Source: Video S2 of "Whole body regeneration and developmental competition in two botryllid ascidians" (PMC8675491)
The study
Botryllus schlosseri and Botrylloides diegensis are colonial marine chordates. Their individual bodies (zooids) and developing buds share one blood vasculature, embedded in a transparent cellulose-based tunic. The authors surgically remove bodies, leave vasculature behind, and follow what happens to it.

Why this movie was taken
It accompanies the description of the marginal vessel, the central vessel that connects all zooids and ampullae in a B. schlosseri colony and lies close to the secondary buds that are cut out. Earlier studies held that this vessel must be left intact for colony-wide circulation. The colony is filmed 24 h after surgery. Ampullae are the close-ended, oval ends of vessels, found throughout the tunic and concentrated at the colony periphery. Single panel, apparently darkfield stereomicroscopy without fluorescent markers; colours are natural. Wild-collected animals from Santa Barbara, genotype not stated. No clock or scale bar is visible in the frames; frame interval and duration are not stated (probably a short continuous recording rather than a long time-lapse, but this is unsure).

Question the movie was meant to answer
What is the condition of the remaining vessels one day after surgery, and what, if anything, is the blood in them doing across the colony?

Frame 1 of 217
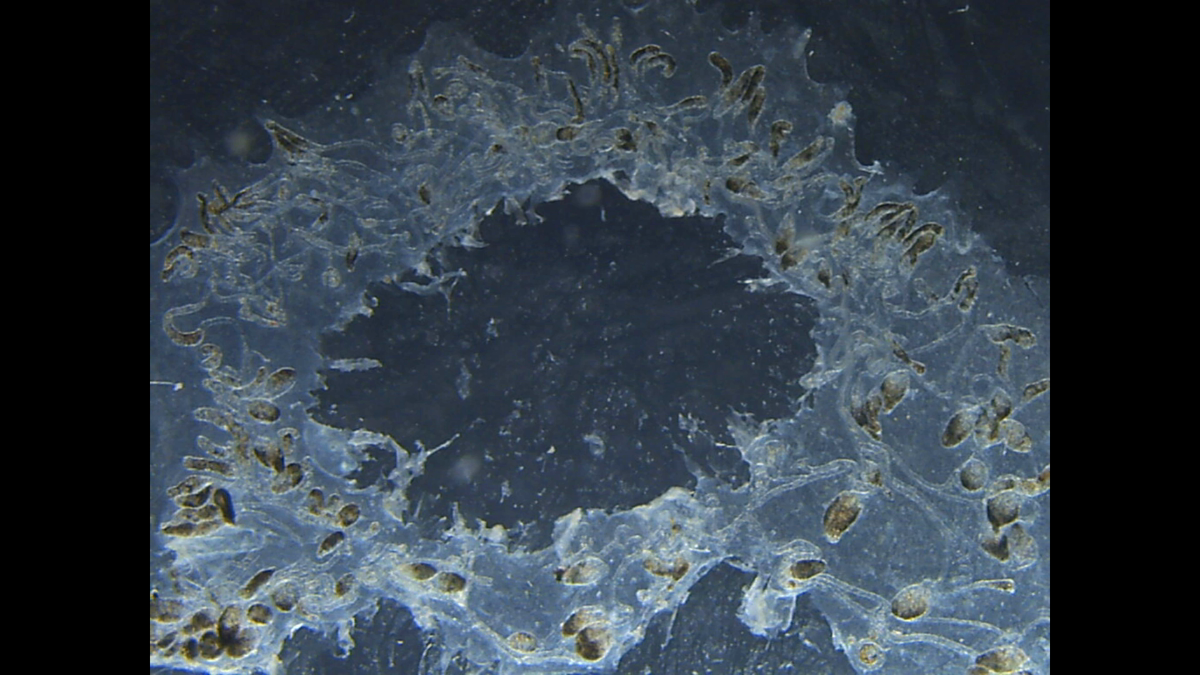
This is a *Botryllus* vascular bed that has lost its bodies but kept its plumbing. Normally the heart of each zooid drives blood through the shared vessels, periodically reversing direction, while the blind-ended ampullae contract, store blood cells and help anchor the colony. In botryllids the vessel wall is a single epithelial layer around a lumen lined with extracellular matrix, and other work shows that ampullar epithelium can contract without a heart. With the zooids and buds cut out, any sustained colony-wide flow would have to come from the vessels themselves and pass through whatever connections survived or reformed, hence the interest in the marginal vessel.

At 24 h, the tunic surrounds a large, ragged central gap where bodies were presumably excised, and I can make out no intact zooid. The remaining vasculature has not disintegrated: pale-walled tubes run through the tunic, and many ampullae hold dense, naturally pigmented contents, probably packed pigment cells and other blood cells. Some ampullae are plump ovals, others slender and curved, which may reflect different filling, contraction or remodelling. The vessels crowd and tangle beside the wound, but I cannot trace one continuous marginal vessel around it. A single frame cannot show whether blood is moving, or whether these segments are connected.

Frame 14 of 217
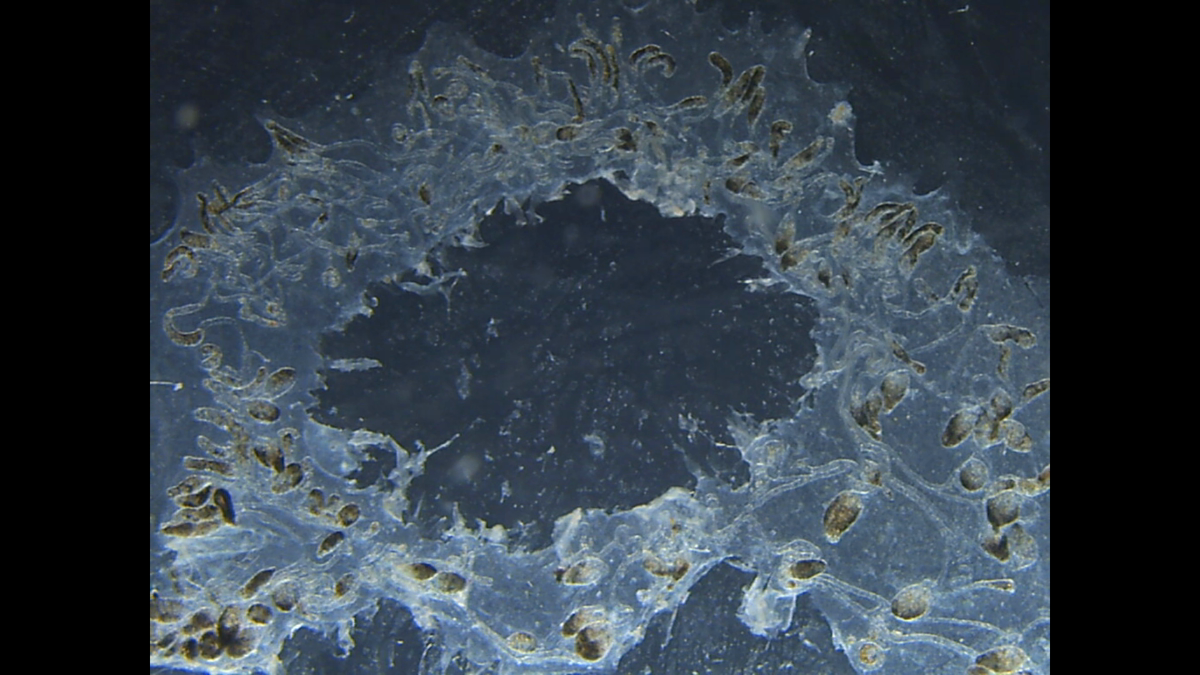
Blood is circulating through the vessels left behind. Fine pale blood cells fill the lumens and stream along them on every side of the wound, even though no zooid heart is visible and the tissue around them stays still. Along the upper border they run quickly from the left side of the colony toward the right. Below the wound they cross the narrow tunic bridge toward the right, then divide at a junction between vessels that reach the right wound edge and vessels that lead to the lower right ampullae. At the lower left they run toward the ampullae there.

The flow is not uniform. The long pale vessel at the lower right carries blood outward but is slowing, and the vessel along the bottom of the colony is almost stationary. The ampullae change little so far. A blurred particle beyond the tunic edge is drifting in the water and is separate from this flow.

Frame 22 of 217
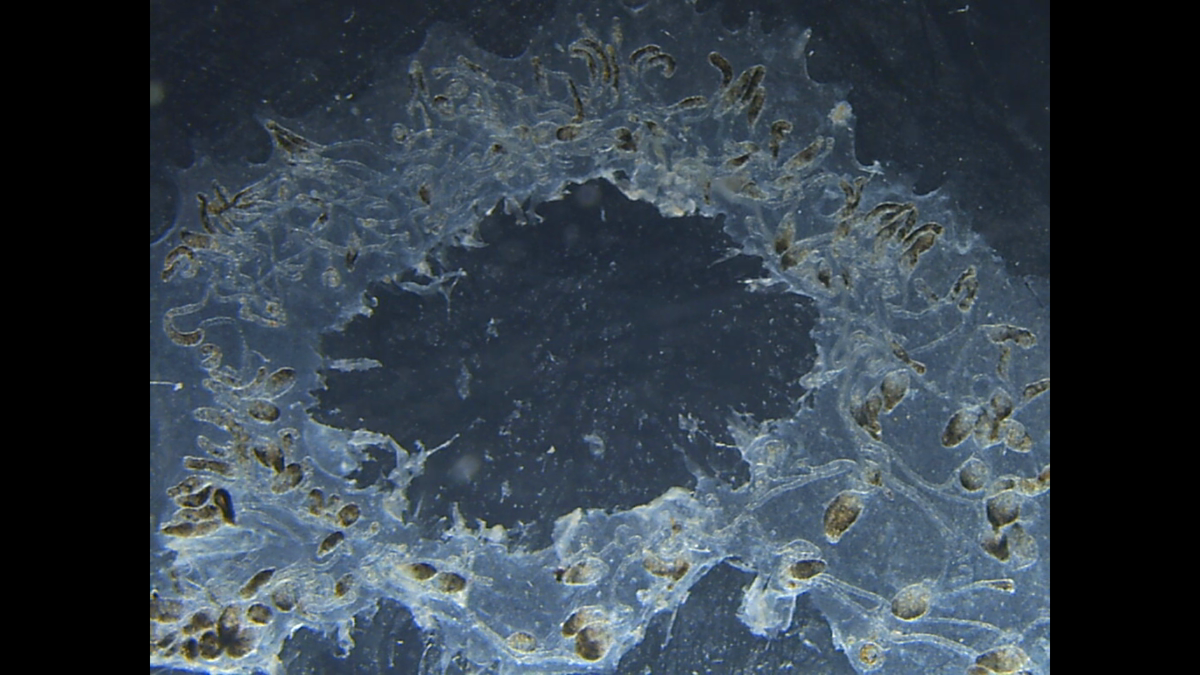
Blood has begun to reverse in part of the network. In the long pale vessel at the lower right, the blood cells slow, stop at about frames 16 to 19 and start back toward the tangled vessels beside the right wound edge. At about the same time the bottom vessel turns, so that its blood now moves toward the lower left. Elsewhere the first direction holds: rightward along the upper border, rightward across the tunic bridge and toward the lower left ampullae.

A single pump would tend to turn the vessels together. Reversal in only some branches suggests instead that local pressure differences are changing, as would happen if different ampullae fill and empty at different times. The plump ampulla to the lower right of the wound has in fact begun to swell very slightly. The blurred particle over the tissue beside the wound is in the water and should not be read as part of this circulation.

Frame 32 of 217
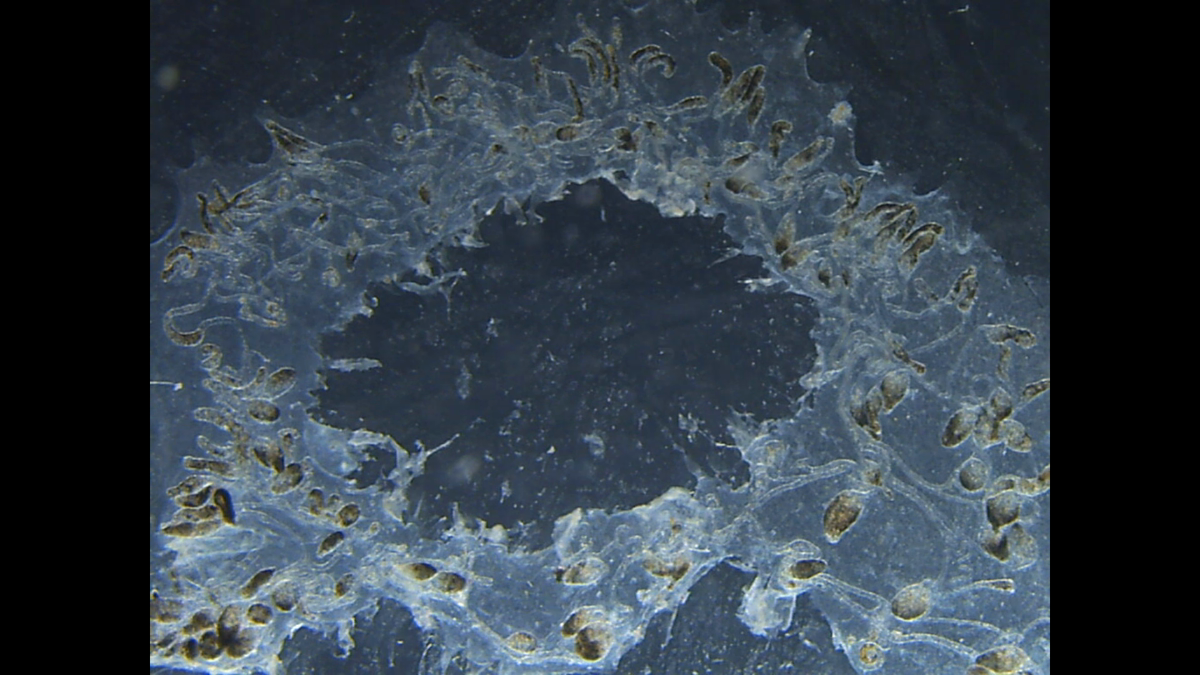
The ampullae to the right of the wound are filling while blood keeps moving toward them. Cells stream quickly out along the vessel to a rounded ampulla far to the right, and that ampulla and the plump one nearer the wound both widen by a few per cent at most, too little to notice by eye. This links the two compartments: blood carried by the vessels is probably stretching the blind ends that receive it.

Other routes keep their direction, rightward along the upper border and across the tunic bridge, while the vessels running from the bridge to the lower right carry blood outward more slowly than before. The ampulla at the upper right of the wound that becomes darker and sharper is a different matter. Its outline clears because a blurred particle in the water moves off it, so it is not evidence of filling.

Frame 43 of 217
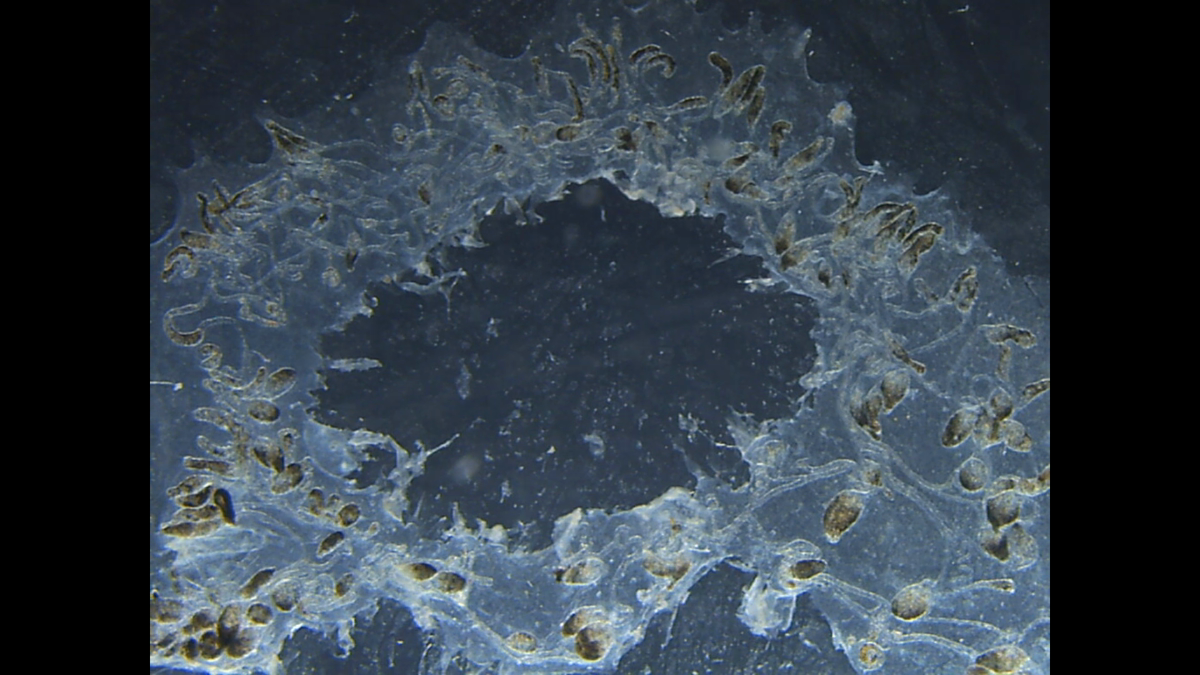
The network now carries opposing currents. At the far end of the lower right vessels the blood reverses at about frame 34 and starts back toward the tunic bridge, while nearer the bridge it still moves outward, so the two currents converge at a branching point and must leave by side branches or enter ampullae there. Blood still crosses the bridge toward the right, runs rightward along the upper border and moves toward the lower left ampullae.

The right-hand ampullae continue to swell slightly. Inside several plump ampullae the pigmented cells occupy only part of the lumen and keep their arrangement, even though paler cells stream through the adjoining vessels. The pigmented cells are therefore probably packed, settled or adherent, and their stillness is a poor guide to whether blood is circulating.

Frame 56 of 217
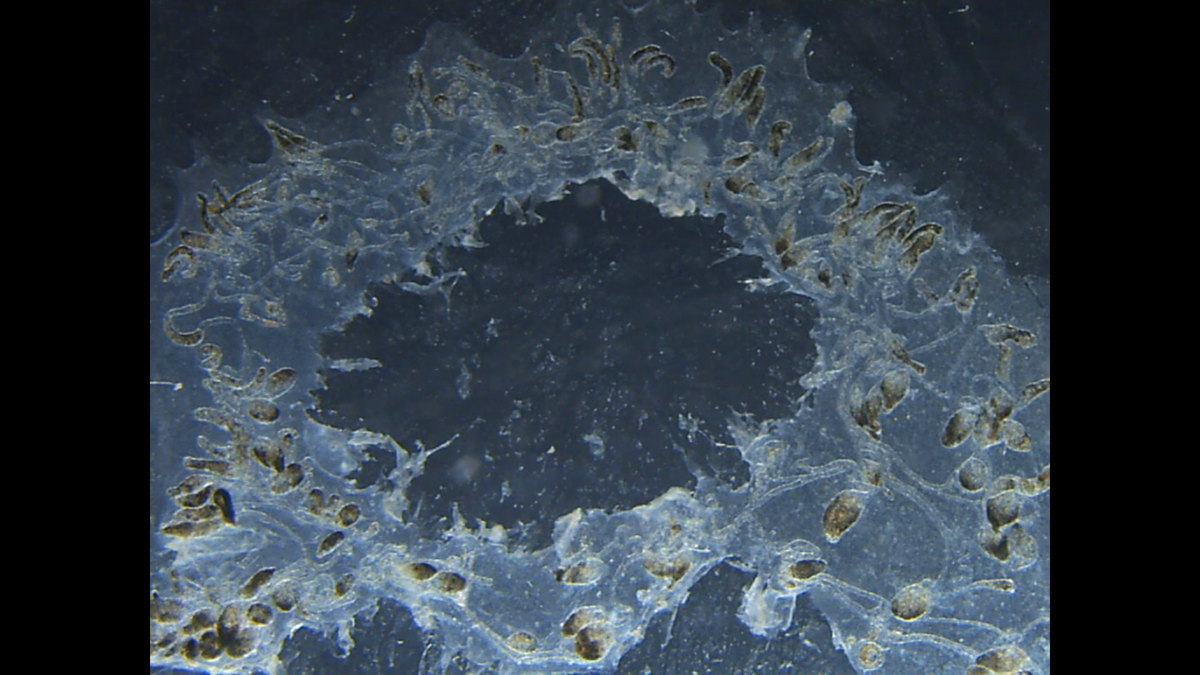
The outward flow is losing speed. Cells in the vessel leading to the rounded ampulla far to the right slow to well under half their earlier speed, while that ampulla has widened by about 5% since the start. A filling, stretched ampulla would resist further inflow, and the epithelium may also be starting to contract. These frames do not separate the two.

The pale vessels to the lower right are not empty channels. Their lumens carry dense trains of small, lightly coloured blood cells, moving inward in the long vessel beyond the plump ampulla and still outward near the tunic bridge. Upper border flow remains rightward, and blood still crosses the bridge toward the right. Dark pigmented cells stay concentrated in the blind ends, so the cells in motion are mainly the paler ones.

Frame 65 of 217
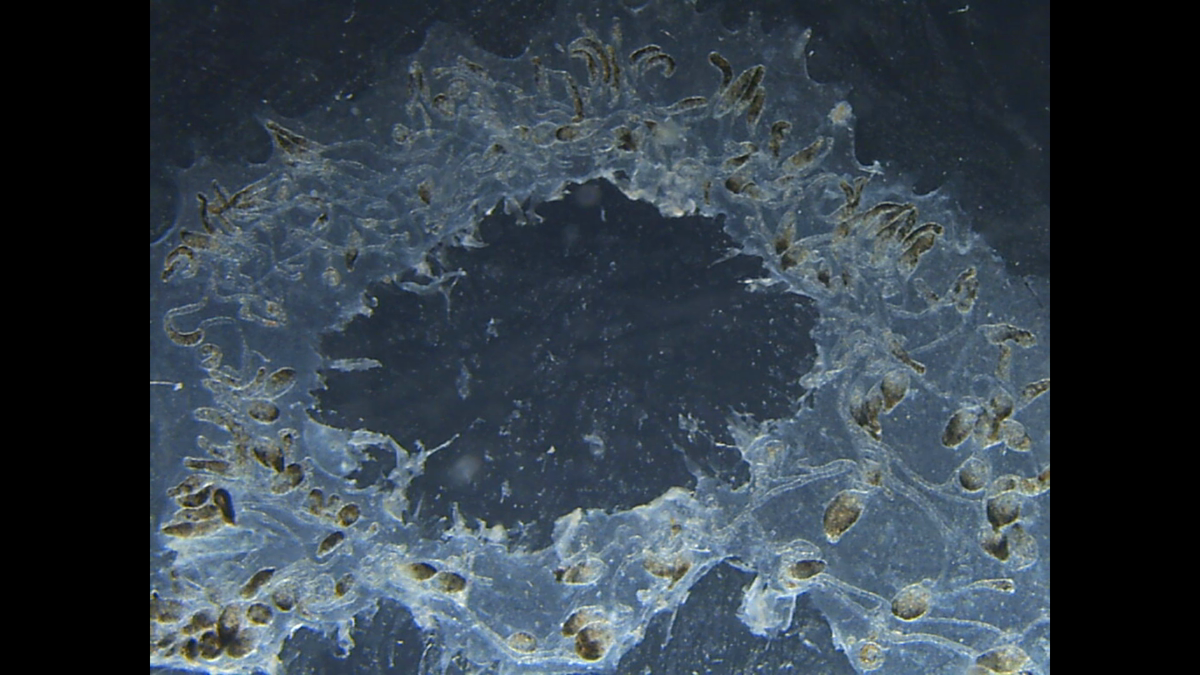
Flow between the two sides of the colony is reaching a turning point. In the vessel from the tunic bridge to the right wound edge, the blood slows to a stop by about frame 64, and the nearer part of the lower right vessels is also almost still. On the other side of the junction, cells are still arriving from the left, so the bridge itself has not reversed yet.

Blood continues rightward along the upper border and toward the lower left ampullae. The right-hand ampullae are close to their fullest, which makes a rise in back pressure from them a likely reason why inflow stops there first. No stream of pigmented cells escapes into the wound, even though blood is plainly moving in vessels near it. That fits sealed cut ends better than simple absence of pressure, but the ends themselves are not resolved.

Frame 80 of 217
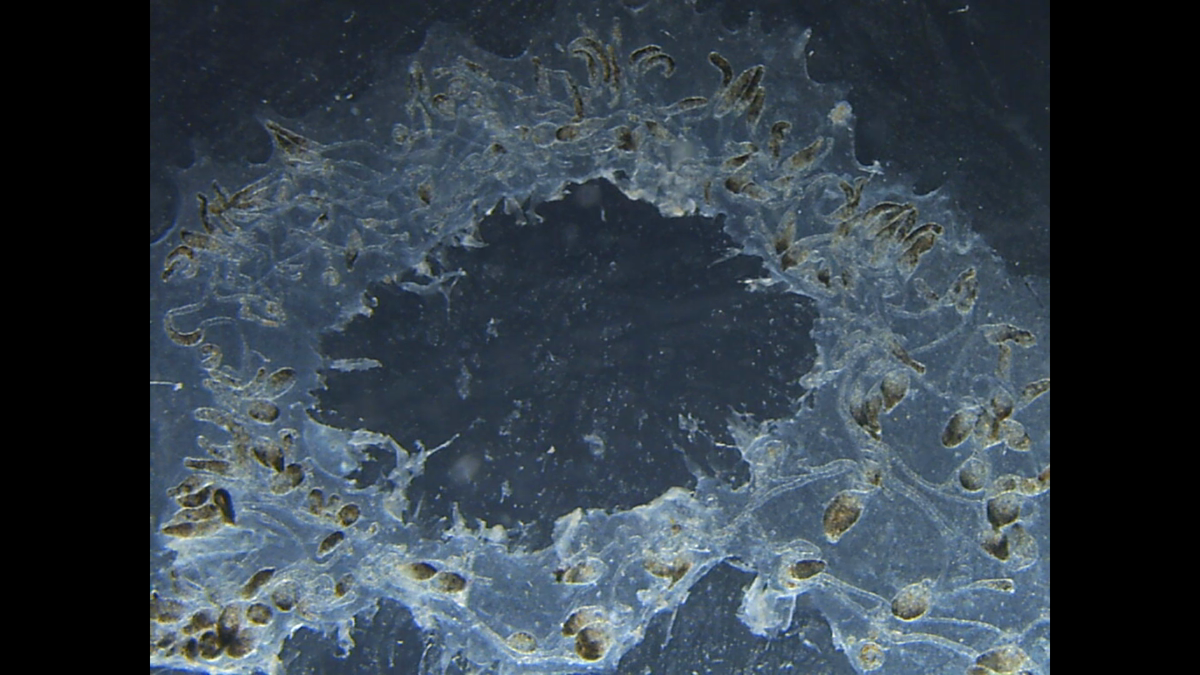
Circulation reverses across much of the right side in this interval. Blood in the nearer lower right vessels turns at about frame 66, a vessel running into the tangle beside the right wound edge at about 70, and the vessel from the rounded right-hand ampulla at about 77. That ampulla had just reached its widest and is beginning to narrow as blood starts to leave it. By frame 80 blood on the tunic bridge itself has stopped moving rightward.

The turn also starts on the far left of the upper border, while the middle and right of that border still flow rightward. The sequence spreads over many frames instead of occurring at once. Matching an ampulla's narrowing to outflow in its own vessel supports ampullae as a driving pressure, either by active epithelial contraction or elastic recoil. Elsewhere the plump ampulla nearer the wound is at its fullest.

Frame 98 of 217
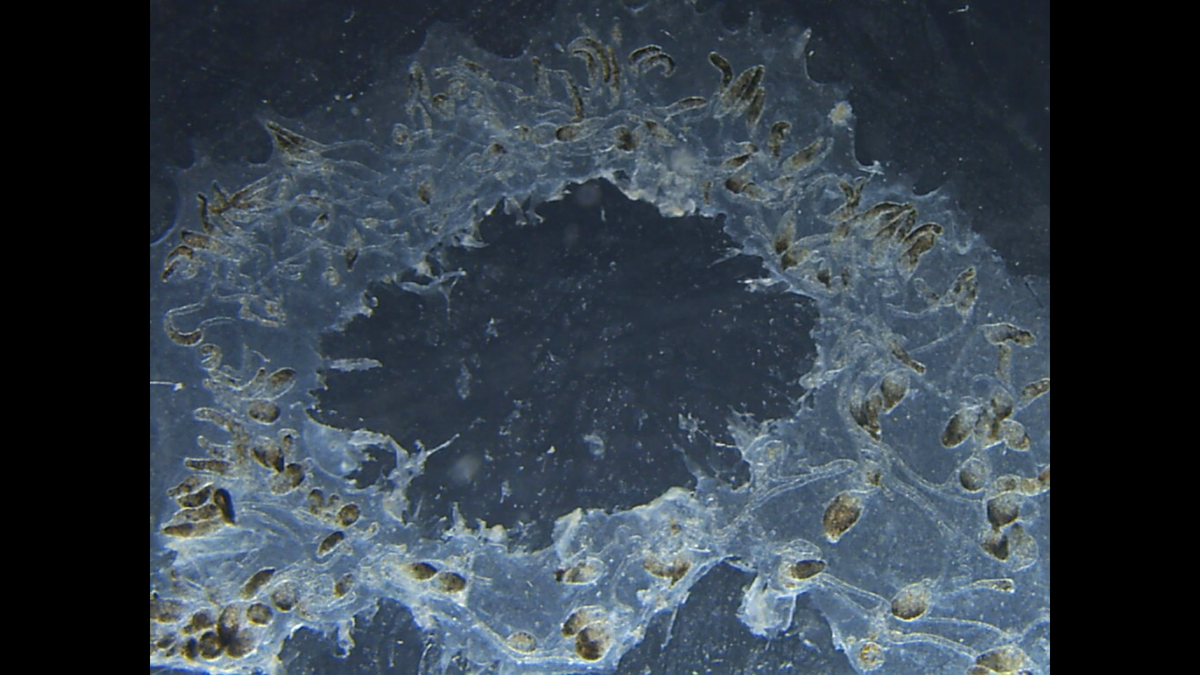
The right-hand ampullae are now giving blood back. Cells return from the rounded right-hand ampulla and from the lower right vessels, meet the stream from the right wound edge at the junction, and cross the tunic bridge toward the left. The bridge therefore contains an open route between the two regions, and blood uses it in both directions.

The reversal keeps spreading. The upper border near the top of the colony turns at about frame 86, and the vessel of the lower left cluster turns at about frame 94, so blood begins to leave those ampullae too. As blood passes leftward over the bridge, ampullae near the bottom of the colony are slightly narrower than at the start, so they are not simply receiving it; the bottom vessel still carries blood on toward the lower left. The plump ampulla to the lower right of the wound has started to narrow.

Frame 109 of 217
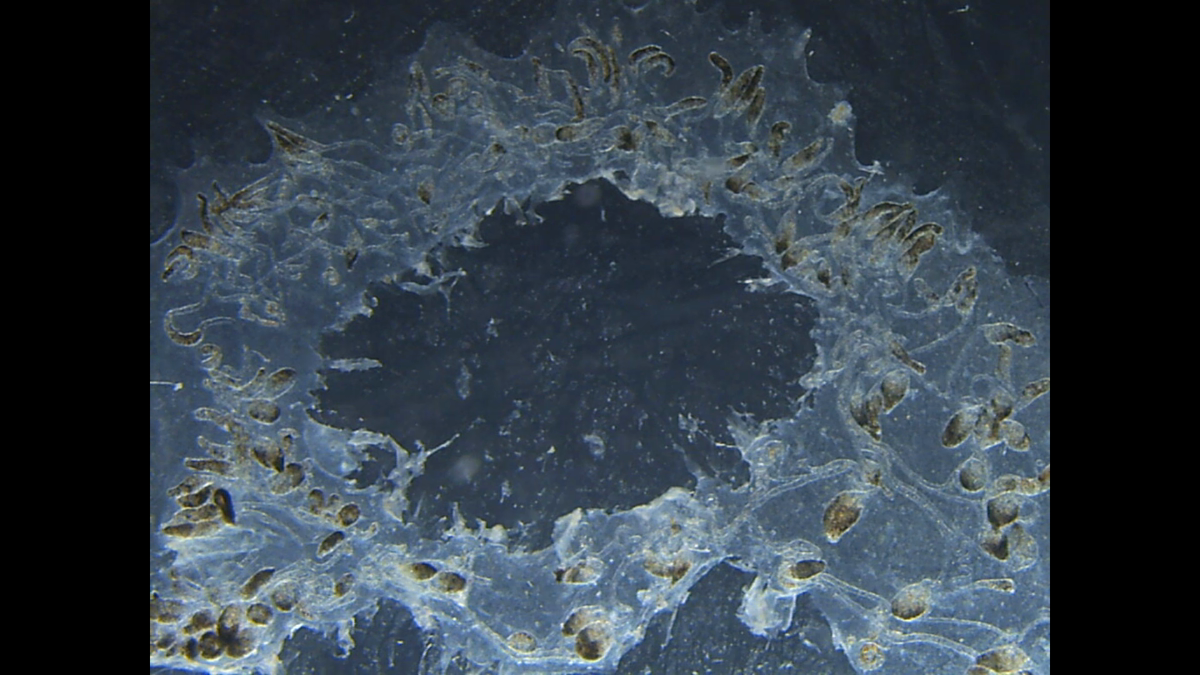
The last rightward flow along the upper border comes to rest. Between frames 98 and 109 cells on its left middle stretch and at its right-hand end slow, stop at about frame 104 and begin to turn back, and the stretch at the very top is almost still. The right side of the colony has already reversed, and blood continues from there across the tunic bridge toward the left.

The long pale vessel at the lower right also pauses, after its earlier inward flow. It holds dense cells while its neighbours stream, showing that a branch can be open but momentarily still when the pressure at its two ends is balanced. A blurred particle slides over the upper wound edge in the water, crossing vessels without following any of them, and takes no part in this flow.

